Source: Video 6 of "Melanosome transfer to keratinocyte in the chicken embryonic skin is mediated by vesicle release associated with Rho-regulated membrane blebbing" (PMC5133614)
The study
The authors label the plasma membrane of melanocytes in chicken embryos (pigmented Hypeco nera strain) and film them in explanted pieces of skin that keep their 3-D structure. They also test the role of Rho signalling in melanocyte behaviour.

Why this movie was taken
Video 6 is listed as the control for a Rho-inhibition experiment: melanocytes at embryonic day 9 expressing EGFP without the inhibitor. Green is gapEGFP, a membrane-tethered EGFP introduced by electroporation into neural crest cells, the melanocyte precursors; surrounding cells are unlabelled. Single panel, confocal, 512 by 512 pixels, with no clock or scale bar visible in the two frames checked. The listing gives 10 s intervals for 190 s (about 20 frames), but this file has 73 frames, so the match, and with it the stage, treatment and timing, is unsure.

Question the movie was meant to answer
How do the cell surface and processes of these melanocytes behave over time?

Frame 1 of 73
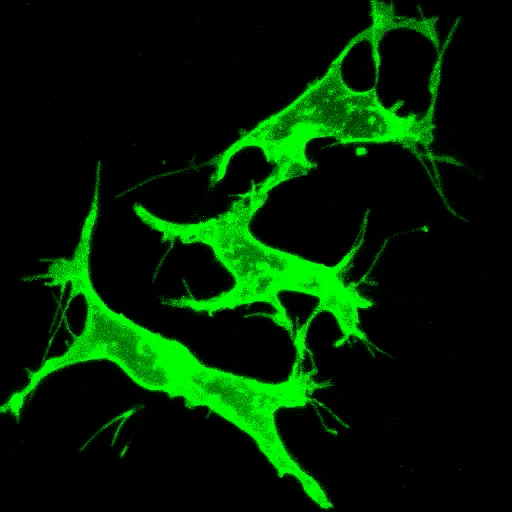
These are melanocytes, neural crest-derived pigment cells, held in explanted chick embryo skin among unlabelled neighbours. Their gapEGFP is tethered to the plasma membrane, so it reports the cell surface, including processes too thin to see with a cytoplasmic dye. In other cells, Rac and Cdc42 signalling to actin drives protrusion, while Rho, through ROCK and myosin II, drives cortical contraction, retraction and blebbing. The same dendrite appears in the study's close-up of elongating and retracting dendrite tips, so these are most likely its untreated, actively motile day 7 cells, listed as projections through about 3 µm of skin, and not the day 9 Rho control. The listed timing, 15 s frames for 600 s, still does not fit 73 frames, so I leave the interval open.

About three labelled cells are already strongly polarised and branched. Each has an elongated body that extends thick dendrites, and the dendrite tips and corners sprout tufts of fine, filopodia-like processes. Branches curve around unlabelled gaps, probably occupied by other skin cells or matrix. Processes also bridge the cells, especially between the middle and lower ones, though a projection cannot distinguish adhesion from overlap. Bright internal patches and spots could be membrane folds or endocytic vesicles. Detached strands near the lower cell probably connect outside the imaged depth. No rounded blebs are obvious; which processes are growing or retracting cannot yet be told.

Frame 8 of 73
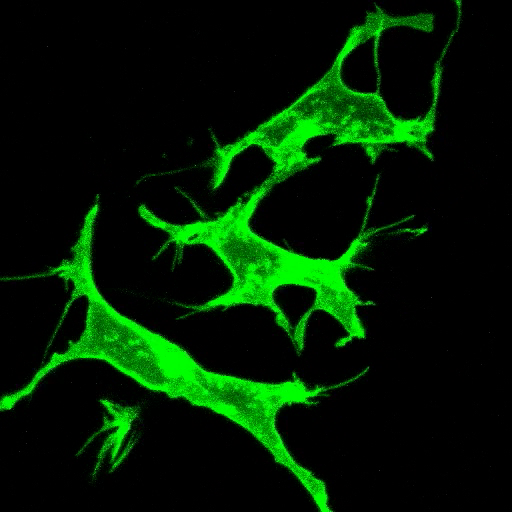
The melanocytes are remodelling their fine processes while their bodies and thick dendrites largely hold position, so protrusion here is mostly local exploration and not migration. The clearest event is between the middle and lower cells, which lose two links at once. In the main bridge, several strands thin to a single thread by frame 4, and it is gone by now, leaving the middle cell's V-shaped branch ending in a free point. Beside it, one filopodium from each cell grows into the gap, the two meet tip to tip by frame 6, and they too are apart by now. Progressive thinning suggests a tether pulled until its contact failed, probably by actomyosin retraction, though losing both links together would also fit a slight shift of the tissue or focus. The bridge between the upper and middle cells persists.

Elsewhere growth and loss run side by side. The upper cell loses its long trailing filopodia, the middle cell sprouts new ones from its dendrites, and the lower cell keeps its one long filopodium as neighbouring ones disappear. The detached strands have become a broad, spiky tuft, which fits a dendrite tip spreading or entering the imaged depth, perhaps from an unseen cell. No blebs appear.

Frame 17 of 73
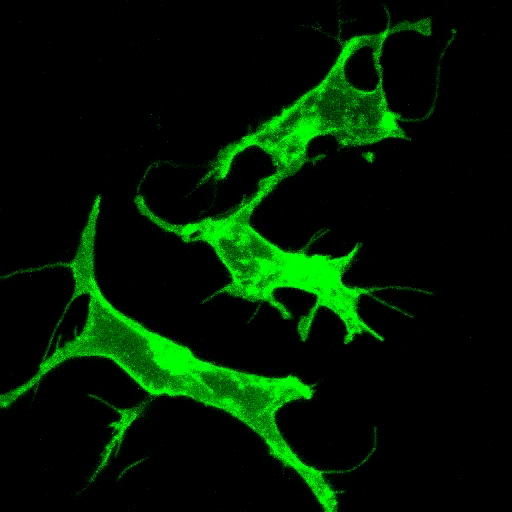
The middle melanocyte is redirecting its exploration. One long filopodium reaches the upper cell's lower margin and stays there for about four frames (9 to 12), then shortens, and its supporting dendrite shrinks to a stub while new filopodia grow from a neighbouring corner of the same end. Withdrawal after apparent contact would fit contact repulsion: in migrating neural crest cells, contact activates RhoA, protrusions collapse there, and Rac1 drives new ones on the side facing away (PMC12083869). Here the new growth lies close beside the old site, so routine turnover is equally possible. The two arms of its V-shaped branch part at their tips, rejoin through a brief web, then separate into free prongs, so membrane or adhesion joining them has probably given way.

The upper cell retracts its spiky corner, concentrating membrane there and leaving a thin thread, probably a retraction fibre still anchored at its far end. A small patch remains off its lower edge, either shed or joined outside the imaged depth. The lower cell withdraws its outward filopodium and grows a curved one from a dendrite. Its underside now appears linked to the narrowing tuft, so the tuft is more likely its own branch than an unseen cell's.

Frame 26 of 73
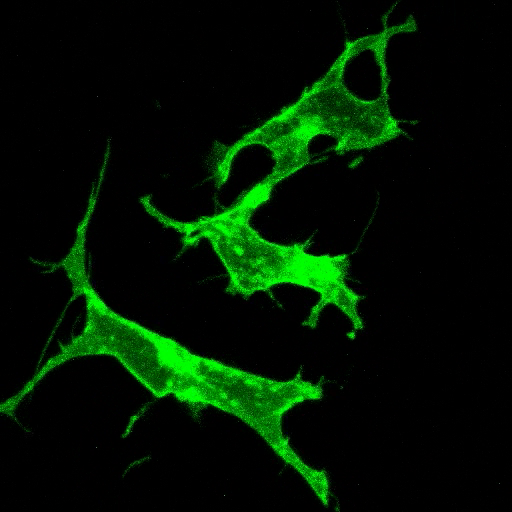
The melanocytes keep turning over their fine processes while their bodies hold shape, but the bridge between the upper and middle cells now changes too. A smooth, membrane-rich swelling fills its middle-cell end, turns lumpy with short spikes around frames 23 to 25, then becomes smooth and elongated again without breaking or clearly shrinking. This could be a dendrite tip bulging and folding under contraction, or membrane and cytoplasm moving along the bridge. Its elongated form and spiky stage argue against a simple bleb.

The upper cell's thread shortens from its far end until only short spikes remain, so it was more likely a retracting filopodium than the anchored retraction fibre I proposed. Fine strands now close a bay on this cell's underside.

The middle cell loses its long filopodia beside the prongs, then sends a new one toward the upper cell from the same corner whose earlier probe had withdrawn. That earlier contact therefore left no lasting block to protrusion there. The lower cell's upper dendrite draws out into a longer, thinner tip, while its tuft shrinks to a stub and one corner grows then withdraws filopodia, suggesting independent local control at each site.

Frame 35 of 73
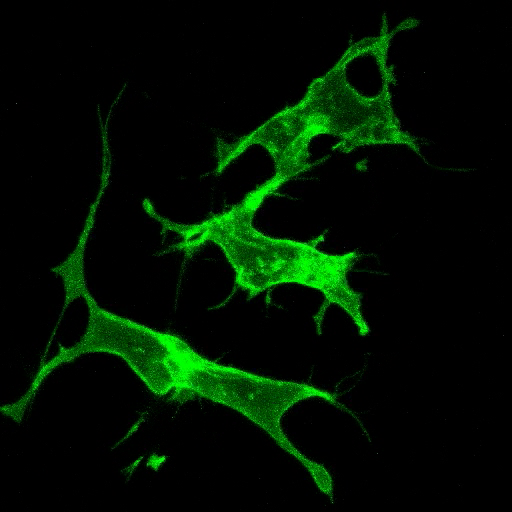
The melanocytes now favour outgrowth, mostly by lengthening filopodia at sharp corners while their bodies stay put. The lower cell's upper dendrite stretches further and forks at its tip, losing its side filopodia as it does so. This cell's blunt, spiky corner tapers as it sends out long, curving filopodia. One of these appears to join a thread from the middle cell's prong from frame 32 to 34, but the link is then lost, so it was probably a probing contact, or overlap.

The middle cell's dense membrane patch breaks into spots and folds, while its opposite corner grows filopodia toward the lower cell. A lobed swelling at the base of its other prong, seen at frames 28 and 29, soon gives way to filopodia and was probably a small ruffle. The upper cell sends out a long, thin filopodium late and quickly. Local actin polymerisation, probably formin- or Ena/VASP-driven, would fit such thin growth.

A membrane-rich seam now crosses the lower cell's body, so it may be two overlapping melanocytes, or one deeply folded cell. The upper cell has just raised one small, smooth, rounded bulge, which could be a starting bleb or a fold; this one frame cannot tell.

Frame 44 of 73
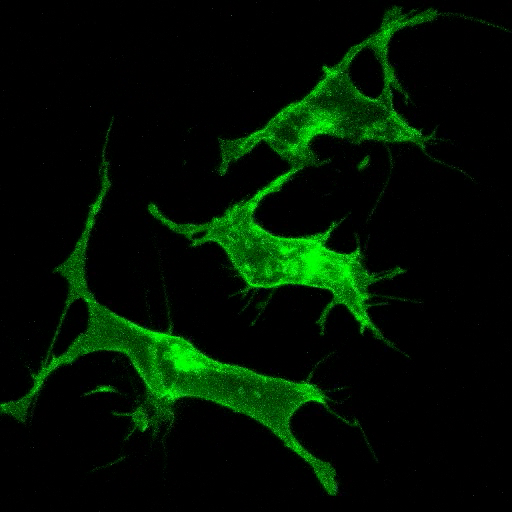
The melanocytes switch where they explore: old processes retract while new filopodia grow from other corners. The lower cell's forked upper dendrite loses one tip and shortens markedly, reversing its earlier outgrowth. Meanwhile the fragments beneath this cell join into a spiky fan that appears continuous with its underside, supporting a dendrite of its own shifting in and out of the imaged depth. It also raises long filopodia from its upper margin as the middle cell's downward thread disappears.

The bridge swelling fades as the upper cell's broad leg shortens, leaving the middle cell's slender arm at a narrow junction. Contraction drawing both sides back would fit, but overlap could still mimic contact. The middle cell loses fine processes around its prongs and sprouts many at its opposite end. The upper cell sends one very long filopodium outward and another down toward the middle cell, although the image brightens at frame 42, so the faintest threads may only then have become detectable. The upper cell's bulge flattens, swells at frame 38 into a smooth dome with a clear membrane rim, turns into a multi-lobed knob by 40 and shrinks to a spike. The round stage looks like a bleb, but the lobes and spike fit a ruffle, so I leave it open.

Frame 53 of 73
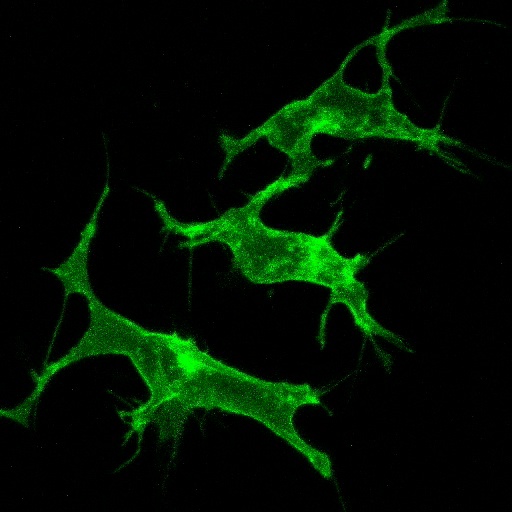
The lower melanocyte is now building a branch. The fan beneath it first thickens into a dense tuft, then spreads into several spiky branches, and a membrane-rich strand now runs from the body edge to the tuft. This supports its being this cell's own dendrite, probably through new actin-driven branching plus a shift into the imaged depth. Meanwhile its stout leg shortens, trailing a thin thread that could be a retraction fibre or a new filopodium.

The middle cell makes contacts on both sides. A filopodium from the upper cell meets ones rising from the middle cell, and together they span the gap from about frame 45 to 48 before coming apart. By frame 52 a filopodium from the middle cell's end and one from the lower cell's corner appear to join, and they are still joined now. In between, one underside filopodium lengthens toward the lower cell, then shrinks back without reaching it. The blunt prong sharpens and sprouts filopodia, including one pointing down.

The upper cell's leg lengthens again and the bridge junction broadens, so the earlier retraction was reversible. Its outer corner fans out filopodia. Still no clear blebs appear.

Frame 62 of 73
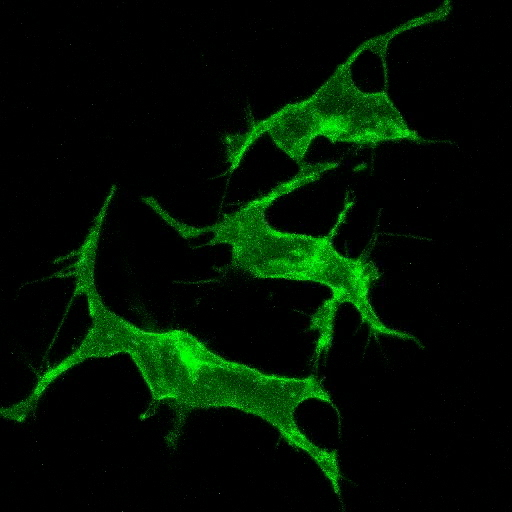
The melanocytes make several brief contacts with one another, and some probes thicken as others are dismantled. A thread joins the middle cell's slender process to the lower cell's corner from frame 55 to 59, then breaks. The process next swells into a broad, membrane-rich, spiky dendrite whose fine tips again almost meet that corner. Actin and membrane delivery probably consolidate such a probe, though a focus shift could add to its apparent width. The link already present beside it parts by frame 58. At the middle cell's other end, the prong draws out a thread that touches the lower cell's upper dendrite at frames 58 and 59, then blunts and withdraws, and its downward filopodium reaches the lower cell's margin only briefly. Contact alone therefore need not stabilise a process; repulsion or routine turnover could explain the losses.

The lower cell's branched tuft collapses to a hook and a faint stub, so the branch I described as being built was transient, or partly left focus. This cell's corner also sends a curved strand toward its sharpening leg, nearly enclosing a gap.

The upper cell strips most filopodia from its outer corner but sends a thread down to the middle cell. Its leg tapers at the bridge while the middle cell's arm now appears to run past it, favouring touching or overlapping cells over fusion. No clear blebs appear.

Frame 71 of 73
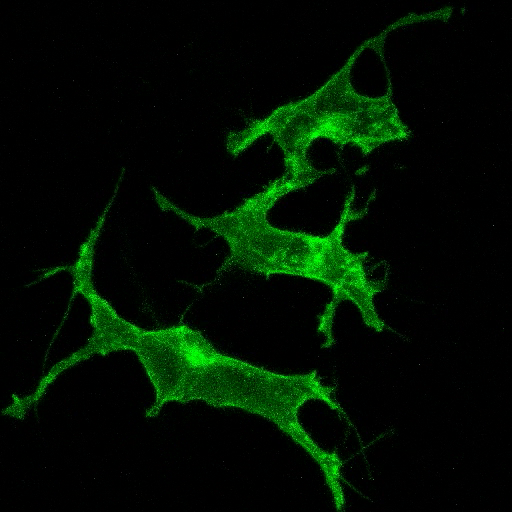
The melanocytes make and lose contacts through thin processes while the bodies stay in place. The middle cell's spiky dendrite draws out a fine thread that meets the lower cell's corner, holds briefly, then disappears as the dendrite shortens and blunts. The thickening I called consolidation was therefore not lasting. Its neighbouring dendrite also shortens, leaving a thin thread that fits a retraction fibre. Meanwhile a filopodium from the middle cell's opposite underside lengthens and branches, appearing to reach the lower cell's upper margin.

At the upper bridge, the middle cell's overshooting arm shrinks to a spur and the junction thickens, so the two cells again look continuous; touching or overlap remains the simpler reading. The upper cell loses its downward thread and spreads its leg into a blunt, broader end. The lower cell's strand frees itself from the leg, reopening the gap, and both sprout long filopodia.

Without clear blebs, this fits local actin protrusion balanced by contractile retraction, though Rho activity is not shown here.

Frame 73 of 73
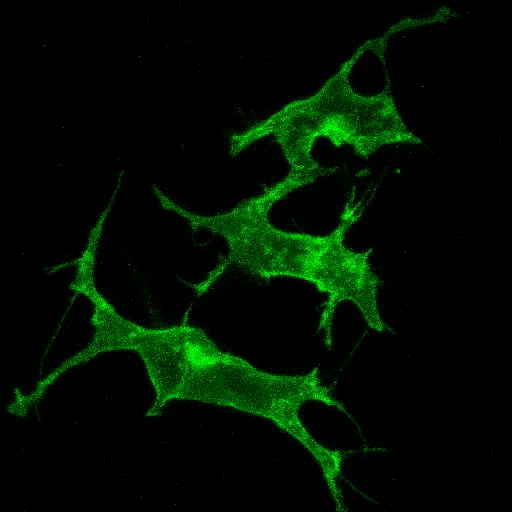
The melanocytes are still rebuilding contacts at their tips. The lower cell's corner sends a thin filopodium up into the gap, and it now appears to meet the middle cell's tapered outer dendrite, next to the spiky one whose earlier thread was lost. Losing one contact therefore does not prevent the same corner from making another with a different partner site.

The middle cell's underside process thickens from a thin thread into a short, blunt-tipped dendrite, and its fine end still reaches the lower cell's upper margin, where it has apparently held for about five frames. Membrane and cytoplasm probably enter along actin support, though a focus shift could contribute. Its upper prong does the opposite: the thick part shortens to a dense knot that bears several fine filopodia directed at the upper cell. Partial contraction with continued actin polymerisation at the tip would fit. The looped filopodia at this cell's end vanish, and the upper cell's corner sharpens to a point.

Across the movie, bodies largely hold position while fine processes, and some dendrites, turn over continually, with only one bulge that briefly resembled a bleb; Rho's role cannot be judged without inhibited cells.

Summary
Three or so gapEGFP-labelled melanocytes kept their bodies nearly in place in the skin, drifting together by about a tenth of a cell length or less, while continually rebuilding their edges. Filopodia grew from dendrite tips and sharp corners, probably by local actin polymerisation. Others shortened or vanished, which fits contractile retraction or actin disassembly.

There is no clock, so times are frame numbers. The middle and lower cells met again and again through thin threads: a bridge and a filopodial pair both lost by frame 8, then links at about 32 to 34, 52 to 57, 55 to 59, 58 to 59 and 65 to 69, one from 69 onward, and a new one at 73. Middle and upper cells met through filopodia at about 9 to 12 and 45 to 48. Most links lasted only a few frames. The lower cell's upper dendrite lengthened and forked by 35, then shortened by 44. Its lower tuft branched by 53 and collapsed by 62. The middle cell's spiky dendrite thickened by 62 and shrank by 71.

The upper-to-middle junction narrowed and thickened but never clearly separated. Growth and loss together kept these cells branched and exploratory, with little movement of their bodies.

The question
The movie answers this well for processes. Filopodia turn over, whole dendrites lengthen, shorten or branch, and opposite corners of one cell often behave differently (compare frames 1, 17, 44, 62 and 73). Contacts are frequent but brief, and a corner that lost one can soon make another.

The clip is most likely the study's day 7 movie of actively motile melanocytes, not the day 9 Rho control: its close-up of dendrite tips shows the same dendrite frame for frame. The listed 15 s interval for 600 s does not fit 73 frames, so rates cannot be given. If the listing is right, each image projects about 3 µm of depth, so apparent contacts may be overlaps.

Only one bulge, on the upper cell at frames 35 to 44, briefly looked like a bleb before becoming lobed and spiky. A 20-frame movie of the same study that fits the day 9 control shows many rounded blebs, so bleb-poor, filopodia-rich edges may belong to the younger stage, though different cells are being compared. The signal falls by about half, probably through bleaching, with upward steps at 42, 48 and 57 that suggest raised gain, so faint processes are not equally visible throughout. Rho's role cannot be judged from this clip.

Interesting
1. A detached membrane patch stays below the upper cell from frame 1 to 73, changing from round to mostly elongated. It could be shed melanocyte membrane, perhaps held by a keratinocyte, or a process linked outside the imaged depth. Confidence is low. Z-stacks with labelled keratinocytes and a melanosome marker would decide.

2. Some loops last while nearby filopodia turn over: the upper cell's large gap and the lower cell's thread beside its upper dendrite are present throughout. The cells may wrap a neighbour or matrix and stabilise those struts. Persistence is fairly sure, the cause is not. Labelling neighbours, adhesions and microtubules, then cutting a strut by laser, would test it.

3. The lower cell's central membrane-rich patch persists while its dendrites remodel. It could be a Golgi or recycling-endosome store supplying membrane, but folding or cell overlap is equally possible. Confidence is low. Golgi and Rab11 markers, z-stacks and photobleaching would separate these.

